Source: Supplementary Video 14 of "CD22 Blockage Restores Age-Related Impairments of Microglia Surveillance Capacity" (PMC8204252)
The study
The authors use two-photon live imaging of acute mouse brain slices to ask whether age and the surface receptor CD22 influence the shape and process movements of microglia, the resident immune cells of the brain.

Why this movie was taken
It is the antibody-treated recording from aged mice; a companion movie shows an aged slice given an IgG isotype control. The 300 µm coronal hippocampal slice is from a male CX3CR1-GFP reporter mouse aged 13-16 months, kept in anti-CD22 blocking antibody (5 µg/ml) for at least 90 min before imaging. Single panel, greyscale: the signal is GFP, which marks microglia (cell bodies and processes). One microglia in hippocampal CA1, more than 80 µm deep, was centred in the field; neighbouring cells are also visible. According to the methods, each frame is a maximum projection of a 60 µm stack (1 µm steps), field about 129.5 µm wide. Eight frames, printed clock 0 to 21 min, so about 3 min apart. Scale bar 20 µm. Label: "aged CD22".

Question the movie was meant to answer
What do microglia in an aged slice treated with CD22-blocking antibody look like, and how do their processes behave over time?

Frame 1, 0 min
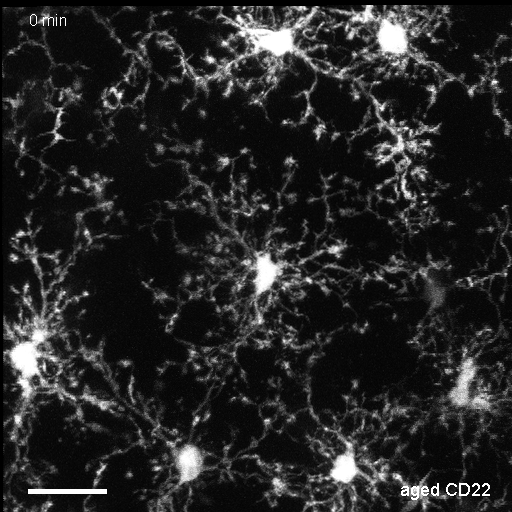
Microglia are the brain's resident immune cells. Each holds its own patch of tissue with a small, mostly stationary cell body and a branched arbor, whose fine tips extend and retract by actin remodelling, sampling synapses, neurons and debris. In other work, injury-released ATP/ADP acting on P2Y12 draws the processes toward damage, while THIK-1 potassium channels help maintain branching and baseline surveillance (PMC5783715). CD22 is an inhibitory, sialic acid-binding receptor that rises about threefold on aged mouse microglia and restrains phagocytosis (PMC6563350). The antibody tests whether CD22 also influences shape and motility in old cells.

At the start, these aged, CD22-blocked microglia are clearly ramified rather than amoeboid. GFP fills compact cell bodies, each about 27-49 µm from its nearest neighbour in projection, and the central cell sends branching processes in all directions, many ending in small tufts or bulbs. A thick process between the upper cells and the central one carries an especially dense tuft, perhaps intense local sampling or contact with a target. At the upper left, another process already ends in a ring about 4-5 µm across, either a cup around something unlabelled or a curled tip. Arbors meet at their margins, though the 60 µm projection can make separate branches seem to touch. The rounded unlabelled gaps they skirt probably hold neuronal cell bodies or vessels. Motility cannot be judged yet, and attributing anything to CD22 requires comparison with IgG-treated slices.

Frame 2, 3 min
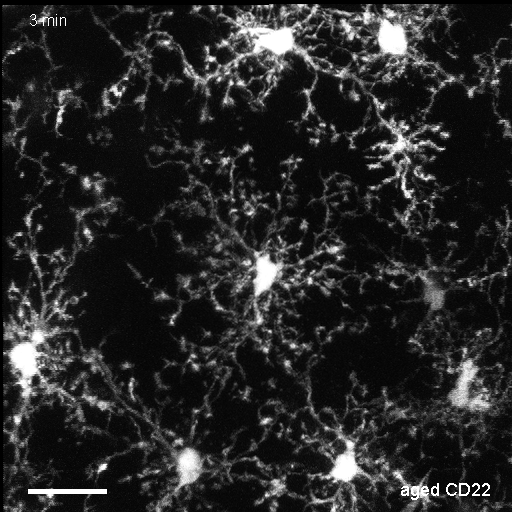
The microglia are actively surveying: their cell bodies and main branches hold still while the fine tips remodel within three minutes, so motility clearly persists in these aged, antibody-treated cells; it is probably actin-driven, since in other slice work cytochalasin nearly abolishes surveillance (PMC12993954). The dense tuft below the upper cells has opened into a spray of separate, blunt fingers, the outermost on the side away from the gap reaching about 2 µm farther, roughly 0.6 µm/min, with less change in reach on the other side. They radiate away from their branch point rather than closing on one spot, which weakens my earlier suggestion of contact with a target and fits local exploration better; a diffuse cue remains possible.

Elsewhere, extension and withdrawal coexist. A central-cell branch facing the tuft gains a curved twig. A thin process pushes about 6 µm into the unlabelled gap to its left, near 2 µm/min and the clearest single advance here. At the upper left, a bright, straight process does the reverse, losing its forked end and about 4 µm of length. Such mixed turnover probably lets each cell resample its patch without changing territory.

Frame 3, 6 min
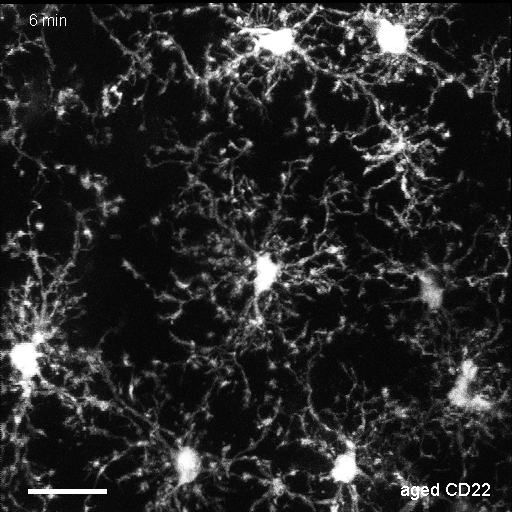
The microglia keep surveying by redistributing their processes, with growth on some branches offset by loss on others while cell bodies and main trunks stay put. The dense tuft is no longer evenly radial: its fingers facing the central cell have lengthened by roughly 2 µm, while those on the opposite side look thinner and less distinct. One lower finger now seems to meet a twig of the central cell, though projection through depth could create that contact. Local actin assembly on one side and disassembly on the other would probably produce this bias; a weak cue is possible, but neighbouring arbors do not converge there.

The probe into the gap left of the central cell holds its reach and swells at its tip into a club. The central cell's upward process replaces its small terminal tuft with a hooked, sideways extension, whereas the knobbed tips on a branch hanging from the upper cell become sparser. At the upper left, the bright, straight process gives up another 3 µm and is now a stump, a retraction of about 7 µm in six minutes. The ring beside it keeps an opening just over 2 µm wide while its outer wall brightens; it may be cupping a small target, but no uptake is shown.

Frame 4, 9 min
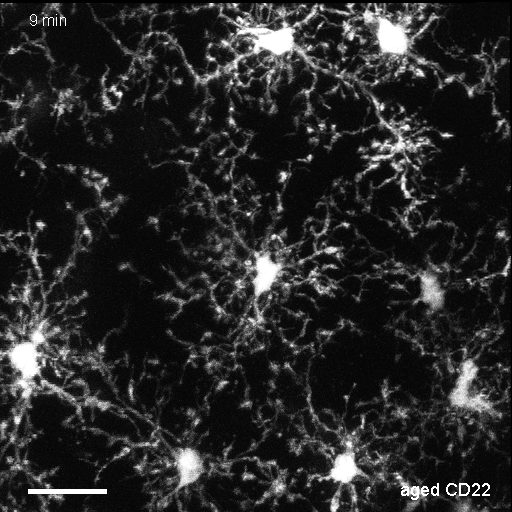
The microglia now undo some of their recent advances and continue others, so neighbouring fingers on one branch behave independently while cell bodies and main trunks stay fixed in the plane. The lower tuft finger that seemed to meet the central cell's twig no longer bridges to it, and that cell's branch curls into a hook, so any touch was brief or only apparent in projection. The finger just above it does the opposite, lengthening by about another 2 µm toward the central cell, while the tuft's far lower side loses fingers. Growth and loss this close together fit separate cycles of actin assembly and disassembly at each tip better than one cue acting on the whole tuft.

The central cell's probe into the gap on its left loses its middle: the shaft fades by nearly half while the clubbed tip stays bright and in place. The process has probably thinned rather than pulled back. Its upward process becomes beaded, with a brighter swelling along the shaft, perhaps cytoplasm gathering as side twigs withdraw. Meanwhile, the branch hanging from the upper cell forks again. The upper-left ring persists and a thin process now rises from its outer wall, so this ending is still active; engulfment remains unsupported.

A dim cell body to the right of the central cell has nearly tripled in brightness since the start, most simply by drifting into the imaged depth.

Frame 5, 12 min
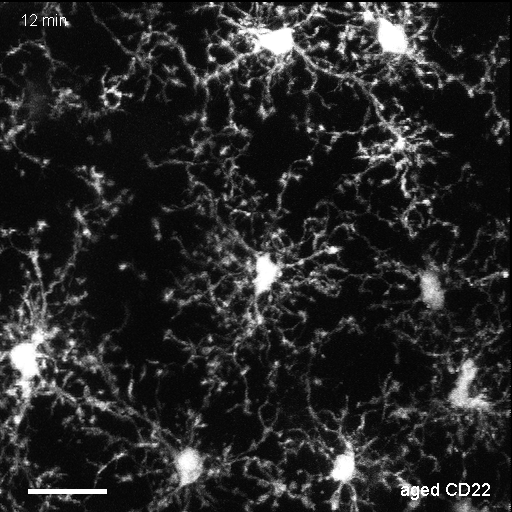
The microglia prune heavily in one place while the rest of the arbor stays in balance, so withdrawal here is a local decision and not a change of state. The upper cell's hanging branch takes the loss: its lower shaft drops to little over half its signal and its knobs thin out, leaving a slim fork above. Beside it, the upper cell's fine brush of twigs is sparser and one process now ends in an open, cup-like fork. The tuft, by contrast, holds its overall extent; the fingers facing the gap lengthen and flatten together into a long arm while a few on the lower side shorten. Cell bodies and trunks stay fixed, so surveillance continues without migration.

The central cell's left-gap probe is now two detached pieces: a compact, bright bulb at the far end and a blob midway, while the stub nearest the cell rounds into a second bulb. Beading of a thinned process would leave such pieces, with the linking thread below detection. The cell's right-hand branch carries a compact terminal bulb, and a short upright twig thickens beside it. Its upward process keeps its sideways tip, but the earlier swelling now carries a short side twig; the swelling may therefore have been a branching site rather than cytoplasm left by withdrawal. The upper-left ring stays complete with an unchanged opening and sends a new short arm sideways. Wrapping of a small target is possible, but a curled process would look similar and no uptake is visible.

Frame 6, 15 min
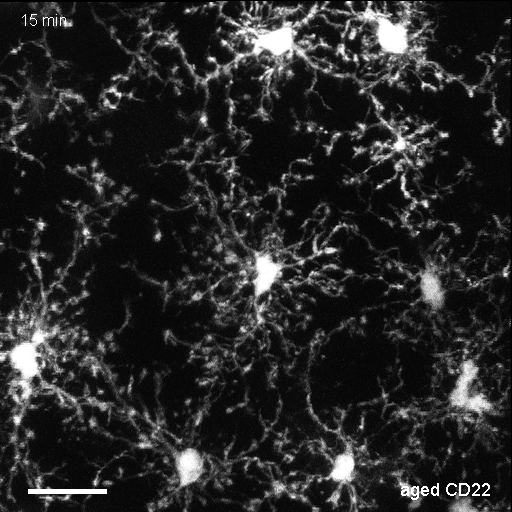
The microglia regrow on several branches while retraction continues on others, so turnover stays balanced across the field. The central cell's probe into the gap on its left is again a continuous process, running out to where the isolated bulb has sat since 9 min; that bulb dims as the shaft reappears. Because the tip never left, the cell has probably refilled or rebuilt a thinned process rather than revisited an abandoned site. From the other side of the gap, a process of the left-hand neighbour also brightens and reaches in. On the central cell's upward process, the short side twig has lengthened into a second sideways arm, strengthening the idea that the swelling marked a branching site.

The central cell's right-hand branch loses its compact bulb for a blunter tip beside a thickened, upright twig. In the tuft, fingers facing the gap clump and shorten as another, pointing down toward the central cell, lengthens by about 2 µm, probably by local actin assembly. The upper cell's hanging branch goes on withdrawing: its lower shaft is gone and only a thin zigzag twig is left. The cup-like ending on the neighbouring process stays in place and draws together. The upper-left ring keeps its opening, and its sideways arm has grown and forked, behaviour of a working process end rather than a closing cup; engulfment remains unsupported. Cell bodies stay put.

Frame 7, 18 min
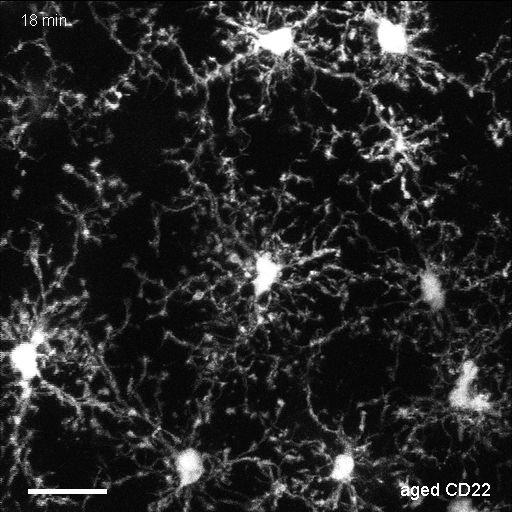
The microglia continue to trade processes rather than gain or lose arbor overall, with cell bodies and trunks fixed. On the central cell's upward process, the original upper sideways arm fades to a faint remnant while the newer arm below it remains, so a branch formed within the last several minutes outlasts the tip it grew beside. The cell's right-hand branch loses its upright twig and becomes a straighter shaft with a blunt end, and a looped twig nearby disappears.

Elsewhere growth wins: the probe into the left gap persists and forks, and the upper cell's zigzag twig acquires a small bulb at its tip, possibly a new sampling contact. Left of the tuft, scattered knobs now read as a connected, branching process, through growth or a shift in depth. A lower tuft finger appears to meet a thin twig, though projection could join them. The upper-left ring's opening looks narrower, but collapse of a curled process would explain this as well as engulfment.

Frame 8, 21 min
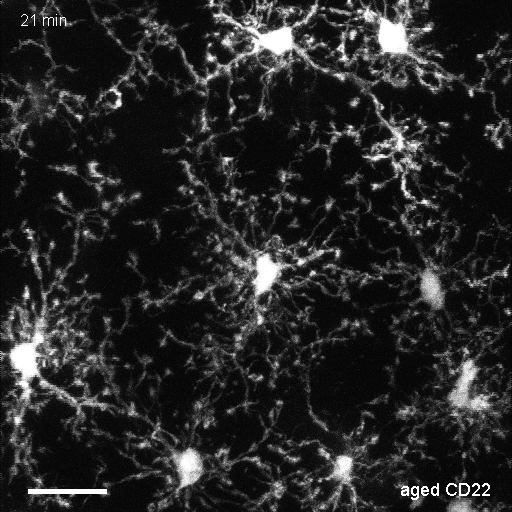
The microglia end the recording still exchanging fine processes around fixed cell bodies and trunks, with no migration in the plane or rounding up. The tuft has again changed direction: its long fingers facing away from the gap shorten into small knobs, one on the gap side becomes a thick, blunt arm, and a lower process now curves out to meet a neighbouring knob. This probably reflects actin assembly shifting between tips.

The upper cell's zigzag twig and its bulb are gone, so any contact there was brief. On the central cell, the upward process gathers its tip into a compact cluster, and the left-gap probe breaks again, leaving an outer piece detached from a thicker stub, through retraction or thinning below detection. A side branch of that stub now appears to touch the left-hand neighbour's process in the gap, perhaps a meeting of two territories, though projection could join them. Thin twigs between tuft and central cell also look broken. Two cell bodies along the lower edge dim, so a small depth drift may add to the losses there.

The upper-left ring widens back to its earlier size and its lower-left rim thins almost to a break, so its narrowing at 18 min was not progressive closure; engulfment remains unsupported. Over 21 minutes these aged, antibody-treated cells stay ramified and motile, but whether CD22 blockade contributes needs measured comparison with several IgG-treated aged slices.

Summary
Microglia survey the brain by keeping cell bodies and main branches in place while actin-driven fine processes extend and withdraw, so each cell repeatedly samples its own patch. Here, GFP-filled cells in aged, antibody-treated CA1 stayed ramified for 21 minutes, without migrating in the plane or rounding up. Gains and losses of process nearly balanced in every interval, so the arbor turned over at constant size. Turnover was already visible by 3 min, when a dense tuft on an upper cell's branch opened into separate fingers. Its fingers then acted independently: those facing the central cell lengthened at 6 min, one kept growing at 9 min while its neighbour shortened, and the far side dwindled to knobs at 21 min. The central cell's probe into the gap on its left advanced about 6 µm by 3 min and clubbed at 6 min; its shaft faded at 9-12 min while the tip stayed bright, was continuous again at 15 min, forked at 18 min and broke at 21 min. Elsewhere, one upper-left process retracted about 7 µm by 6 min, and the upper cell's hanging branch withdrew from 12 min. No sustained convergence appeared, which fits baseline surveillance better than a directed injury response. One cell body brightened early and two dimmed late, so a modest depth drift may exaggerate some changes.

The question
The movie answers its descriptive question. The microglia are ramified, with compact cell bodies and branched arbors ending in fingers, knobs and hooks (0 min and throughout). Their fine processes remodel within each three-minute interval around stable trunks; roughly half of the detected process area differs from one frame to the next, a figure that includes image noise. The clearest evidence is the changing tuft (0, 6, 9 and 21 min), the left-gap probe (0, 3, 12 and 15 min) and the lost hanging branch (9 and 15 min). The aged IgG companion also shows ramified cells with moving processes; its arbors look sparser, but that recording is dimmer, so the two cannot be ranked by eye. The movie cannot show whether blocking CD22 changed shape or motility, or whether age matters: this requires matched, measured IgG and young slices and replicate animals.

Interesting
1. A ring about 4-5 µm across, upper left, is present from the first frame and keeps an opening of about 2 µm without closing progressively. It sends out transient arms (9-18 min) and its rim thins at 21 min. It may be a stalled phagocytic cup or, more simply, a curled process. That it persists is fairly certain; engulfment is speculative. Imaging single planes with labelled debris or synapses, plus a lysosomal marker, would test this.

2. The tuft keeps its branch point while its fingers turn over independently, suggesting a local hub of actin remodelling far from the cell body. The stable position is clear; the mechanism is a guess. In other work the actin-branching Arp2/3 complex is needed for surveillance but not for chemotaxis (PMC12993954), so an actin reporter and local Arp2/3 inhibition could test it, and co-labelled synapses or plaques could reveal a fixed target.

3. The left-gap probe leaves its tip behind as a bright bulb when its shaft fades, then is continuous with it again. Probably the shaft thins below detection and refills, so a process that seems to vanish may still hold its site. I have moderate confidence, since separate processes overlapping in projection could mimic it. Faster three-dimensional imaging with a membrane label would test this.

